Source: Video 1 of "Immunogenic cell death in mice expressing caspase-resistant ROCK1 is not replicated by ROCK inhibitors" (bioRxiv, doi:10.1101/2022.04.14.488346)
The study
ROCK1 is a kinase that is cut by caspases in apoptotic cells. The authors compare mice with normal ROCK1 (ROCK1wt) and mice whose ROCK1 carries a changed caspase cleavage site (ROCK1nc), looking at dying hepatocytes in culture and at liver damage, tumours and immune cells in the animals.

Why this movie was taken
It is the wild-type half of a pair (the other shows ROCK1nc cells). Primary ROCK1wt mouse hepatocytes on collagen-coated glass-bottom dishes were serum-starved overnight, then given 1 µM ABT-199, a Bcl2-selective BH3 mimetic, to induce apoptosis. Transmitted light (described as bright field, 10x DIC objective), single panel, no fluorescent markers. Filming began right after the drug was added, one image every 3 min. The caption says up to 120 min, but the file has 106 frames, which would be about 5 h at that interval, so the total time is unsure. No clock or scale bar.

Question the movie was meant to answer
How does the appearance of wild-type hepatocytes change over time after ABT-199, and how does the timing compare between cells?

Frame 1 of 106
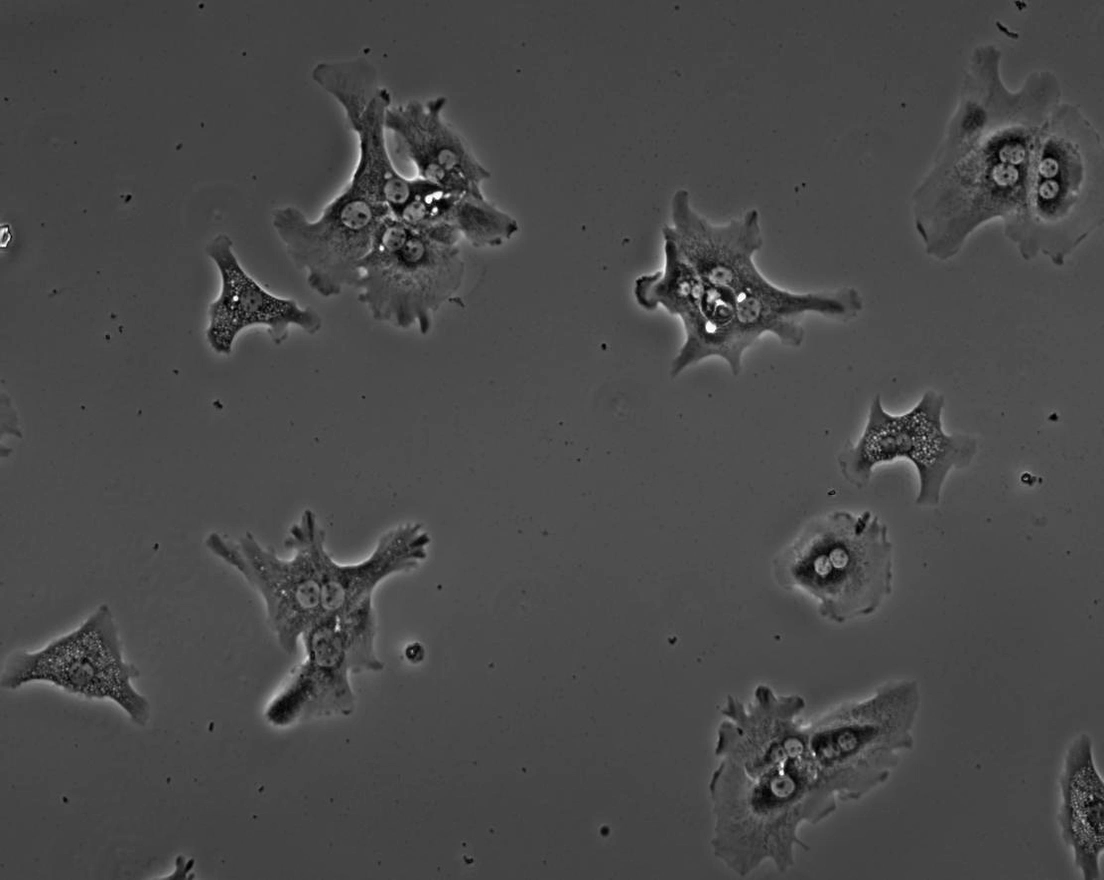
These primary mouse hepatocytes are alive, adherent and well spread on collagen at the start of ABT-199 exposure. They sit singly or in small islands, with broad thin lamellae and ruffled or fingered margins, which implies that actomyosin tension is still balanced by adhesion to the matrix. Many hold two round, smooth-edged nuclei with distinct nucleoli, typical of hepatocytes, and none of these nuclei looks condensed. Bright material between cells in the islands could be bile canaliculus-like spaces, lipid or trapped debris. A few compact, angular cells are packed with granules and have less distinct nuclei; they may be stressed hepatocytes or another liver cell type.

ABT-199 occupies the groove of Bcl-2, releasing pro-death BH3 proteins and Bax. If enough is freed, Bax and Bak permeabilise mitochondria, cytochrome c escapes and caspases activate. In other cells, caspases then cut off ROCK1's autoinhibitory tail, and the unrestrained kinase raises myosin phosphorylation, driving contraction and blebbing. Hepatocytes are known to lean heavily on Bcl-xL and Mcl-1, so their response may be uneven. The wild-type ROCK1 here can be cut, so the test is when each cell retracts, rounds and blebs. No cell is clearly blebbing yet; caspase activity itself is invisible without a reporter.

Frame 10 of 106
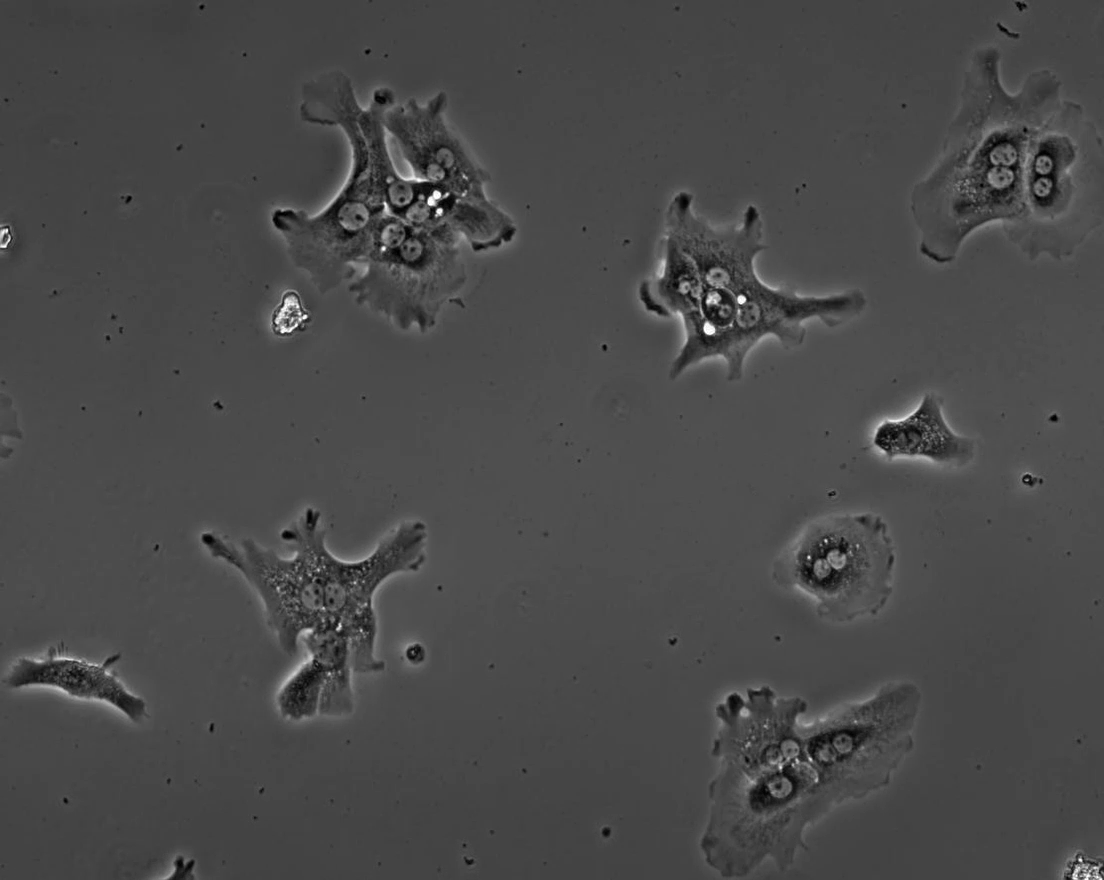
The compact, granule-packed cells are contracting first, each on its own schedule, while the broad hepatocytes stay spread with smooth nuclei. The one beside the large upper island is still spread at frame 3 but a rounded, blebbing mass by frame 4, so collapse takes about one 3-min interval; the blebs then draw into a tighter, refractile body. The one at the lower right edge narrows by frame 6 and is a blebbing ball at frame 7. The four-armed cell above the lone binucleate hepatocyte pulls in one side stepwise, and the triangular cell at the left edge narrows abruptly at frame 10, leaving thin retraction fibres.

Such abrupt rounding fits actomyosin force overwhelming adhesion, probably through caspase-cleaved ROCK1, though neither is measured here. Collapse within about 10 min suggests some cells were already primed by starvation or isolation, with ABT-199 perhaps the final push.

Several initially clear hepatocytes are now gaining granules too: the lone binucleate cell from about frame 7, then the binucleate antler-shaped cell, one cell of the lower island and the left cell of the far-right pair. This favours granularity as a pre-collapse stress state over my earlier alternative of another cell type; the granules could be swollen mitochondria, vesicles or lipid.

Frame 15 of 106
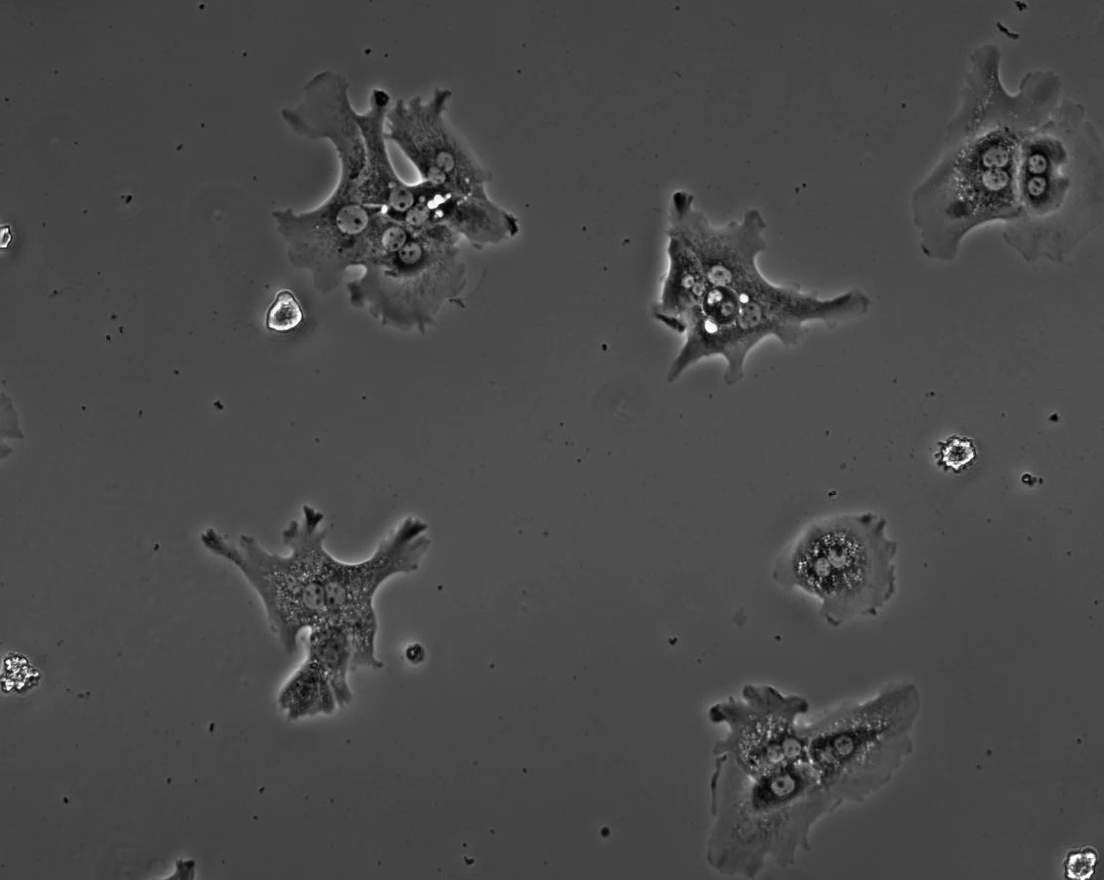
Two more granule-packed cells lose their hold on the matrix, by different routes. The left-edge cell, drawn out into a strip at frame 10, is a blebbed cluster at one end by frame 11. The once four-armed cell above the lone binucleate hepatocyte draws in more gradually, lifts into an angular, refractile body at frame 12, and is rounded and knobbly by frame 13. This fits contractile force winning once the remaining adhesions give way, with the pace probably set by how many hold and in what order. Caspase-cut ROCK1 could supply that force, but the movie does not measure it.

The earliest casualty, beside the upper island, becomes smoother and tighter, so its large blebs have subsided, perhaps as ATP runs down or the cortex stiffens.

The lone binucleate hepatocyte and one cell in the lower island fill with perinuclear granules while their margins stay spread, and the left cell of the far-right pair collects fine granules beside its nuclei. That strengthens granulation as an early stress sign, though whether these cells will collapse is still open. The upper and central islands keep smooth nuclei and lamellae.

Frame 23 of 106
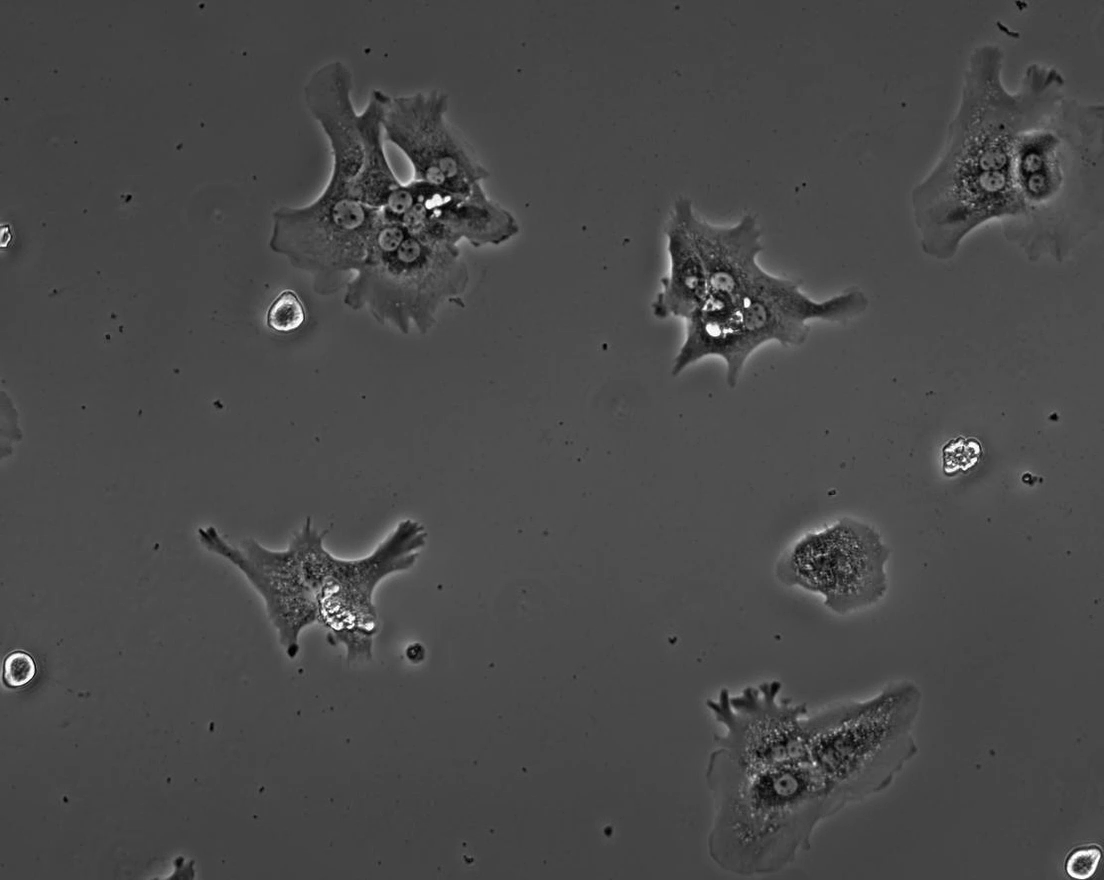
The granular cell attached to the lower side of the antler-shaped hepatocyte now collapses. It stays anchored through frame 20, with its foot narrowing slightly, then is a mass of blebs by frame 22, about 6 min later at the stated interval. It is drawn up against its neighbour rather than rounding where it stood, so it probably released the collagen while cell-cell contacts held. The neighbour stays spread, so death is still decided cell by cell. Contraction and blebbing arriving together fit a sudden myosin surge, as cleaved ROCK1 could provide.

Blebbing is a passing phase: the dying cell at the left edge goes from a lobed cluster to a smooth, refractile sphere by about frame 19, and the lower-right one also smooths, while another still blebs. Fading myosin activity or ATP could explain this.

Granules now obscure both nuclei of the lone hepatocyte, whose margin draws in slightly, and spread through two cells of the lower island. The upper island keeps clear nuclei.

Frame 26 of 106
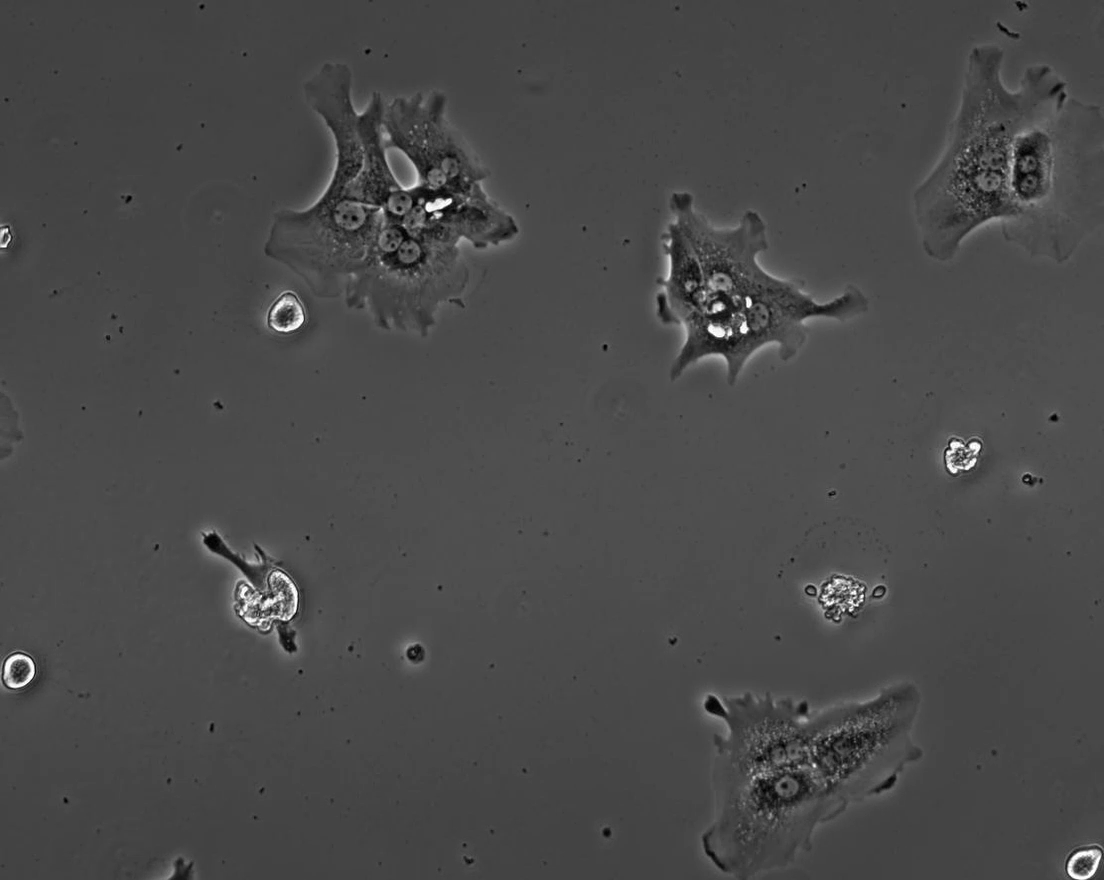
Granule filling now proves to be a prelude to collapse: the lone binucleate hepatocyte, smooth-nucleated at the start and granular since about frame 7, is spread at frame 23 and a blebbing mass at frame 24. It pulls in toward its lower edge so fast that a dotted arc of probable adhesion and membrane remnants marks its old margin, with small stalked knobs on either side. By frame 26 the blebs form a tight rosette. This confirms that a clear hepatocyte, not just the compact cells, dies this way, after a slow preparatory phase and a very rapid contraction.

The antler-shaped hepatocyte follows its dead neighbour within about 15 min. Its right arm thins and frays at frame 25, then releases by frame 26, so the body recoils toward the arm still attached, carrying the blebbed neighbour with it. Sequential loss of anchors under high myosin tension fits, with cut ROCK1 as the likely driver. The close timing could reflect a shared signal or chance.

The lower island stays granular but spread.

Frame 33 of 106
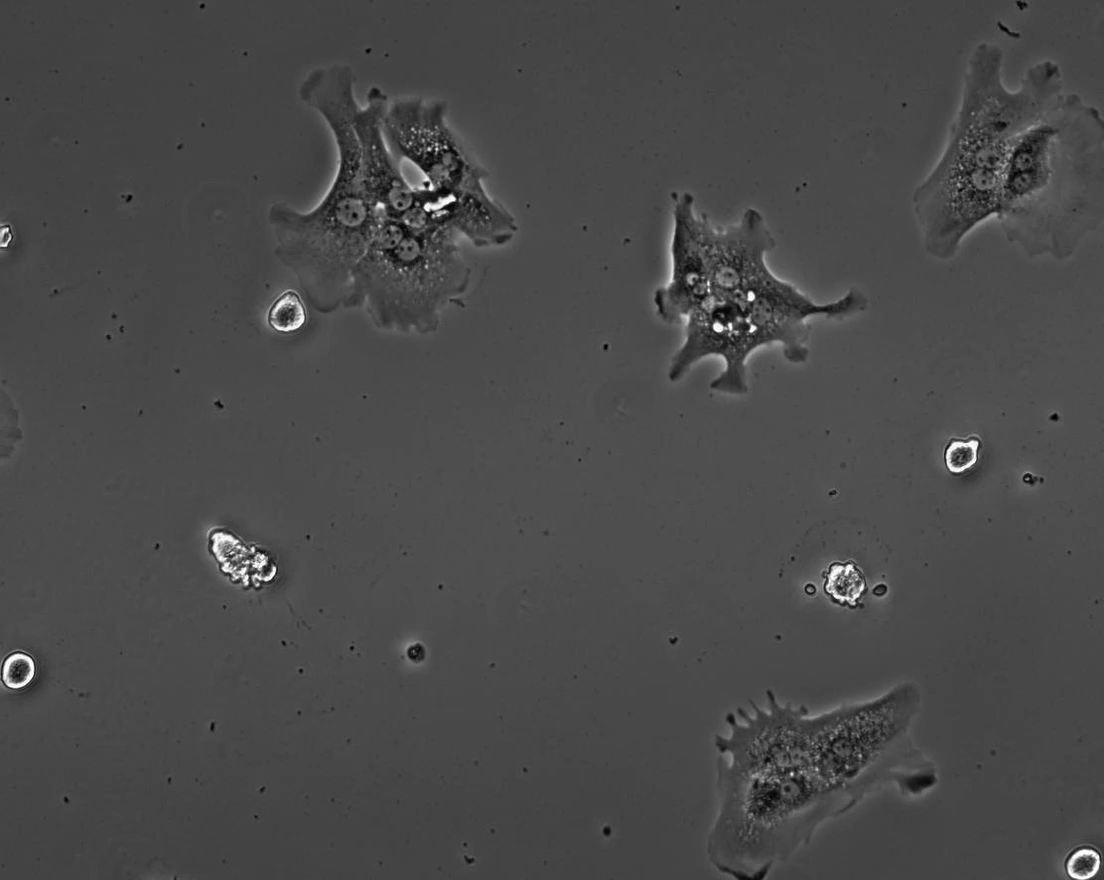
The antler-shaped hepatocyte loses its last anchors: its remaining arm and lower foot hold through frame 27, then by frame 28 the foot is gone and the arm is only a stub, and the body recoils toward the arm's attachment while blebbing. It and its dead neighbour stay together as one clump, and by frame 31 one part is covered in fine, beaded blebs while the other is smoother. This supports persistent cell-cell adhesion after matrix release, with high cortical tension driving blebbing, probably through cut ROCK1.

The dead cells are at different stages. The small lobed cell near the right side settles into a smooth body with one nub by about frame 31, and the lone hepatocyte's rosette tightens.

Granulation now reaches the upper-right cell of the upper island, which had been clear, and increases in the central island, so the slow preparatory phase is spreading unevenly. The lower island withdraws its upper margin, leaving finger-like retraction fibres, yet still pushes out a ruffle on its right. It therefore remains motile and adherent despite its dense granules, and granulation alone does not set the time of collapse. Another cell, of which only a fingered foot showed at the bottom edge, pulls that foot out of view between frames 31 and 33; its body lies outside the field, so its fate is unknown.

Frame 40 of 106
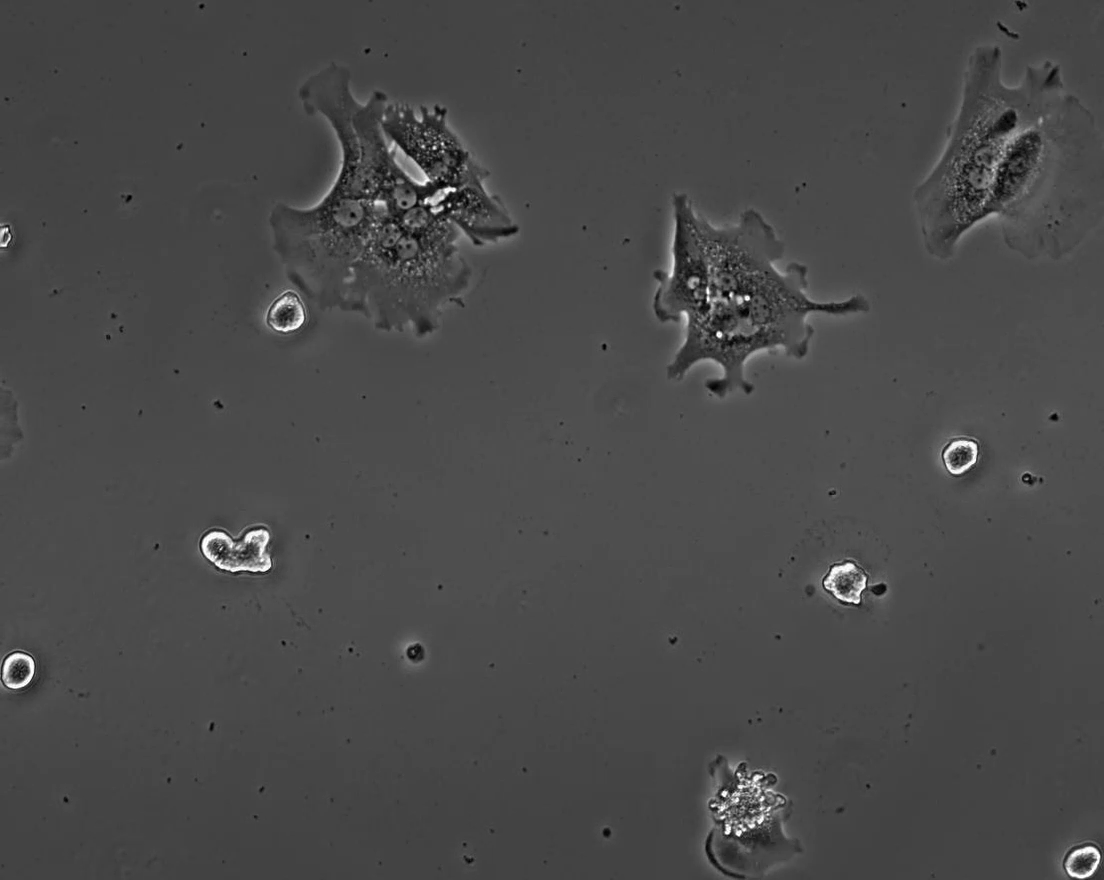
The lower island, granular for over an hour at the stated interval, now gives way. Its cells are all still spread at frame 36, but one interval later the upper-right cell's lamella is gone, leaving a trail of remnants at its old edge, and a two-lobed contracted body sits over the island's lower-left part. The upper-left cell's margin has also pulled in, with its last fingers letting go through frame 39, so the two upper cells probably collapse within minutes of each other. Blebs cover the body from frame 38 and form a crown by frame 40, while a thin sheet beneath stays attached. The sheet may be a surviving neighbour or unreleased lamella. The blebs peaking after retraction fits sustained cortical tension, as cut ROCK1 could supply.

Older corpses are losing their blebs: the antler-shaped hepatocyte and its neighbour become a nearly smooth, lobed body by frame 40, and the lone hepatocyte's rosette turns blunter. Both of its detached knobs lose their refractile look, and one fades almost completely, so their membranes have probably leaked.

The upper island's granular upper-right cell draws in its margin into fingers and its gap from the neighbour widens. In the far-right pair the left cell is dense with granules while the right cell's perinuclear zone narrows and darkens, yet both stay spread. These are probably next, though earlier cells show the wait varies.

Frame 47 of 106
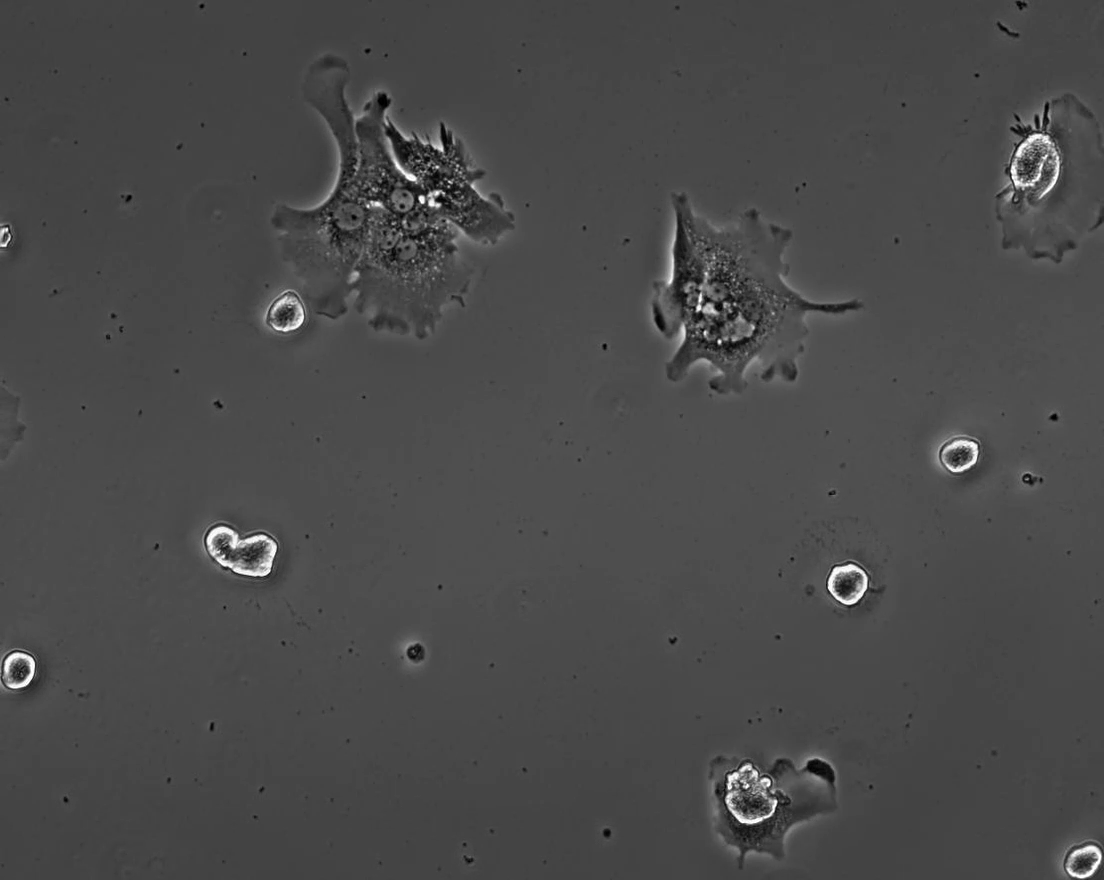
The left cell of the far-right pair, which has slowly filled with granules for over an hour and a half at the stated interval, now collapses. It is fully spread at frame 44, but by frame 45 its left margin has pulled in and it hangs from upper and lower anchors. The lower anchor goes first, the upper-left one releases between frames 46 and 47, and the cell rounds against its neighbour, leaving short retraction fibres. It shows few blebs so far, so contraction and blebbing are separable. High myosin tension, probably from cut ROCK1, would explain the recoil; the neighbour's thin lamella stays attached.

The lower island resolves an earlier doubt: the sheet beneath the corpse is a living neighbour, because it extends a new ruffled lamella rightward from frame 41. The corpse meanwhile loses many of its blebs, and the lone hepatocyte's rosette becomes smooth.

The central island stays spread and ruffling as pale spaces enlarge near its nuclei, possibly vacuoles or intercellular lumens. In the upper island, the granular cell's margin becomes spikier, but its gap narrows, so it is not simply detaching from its neighbour.

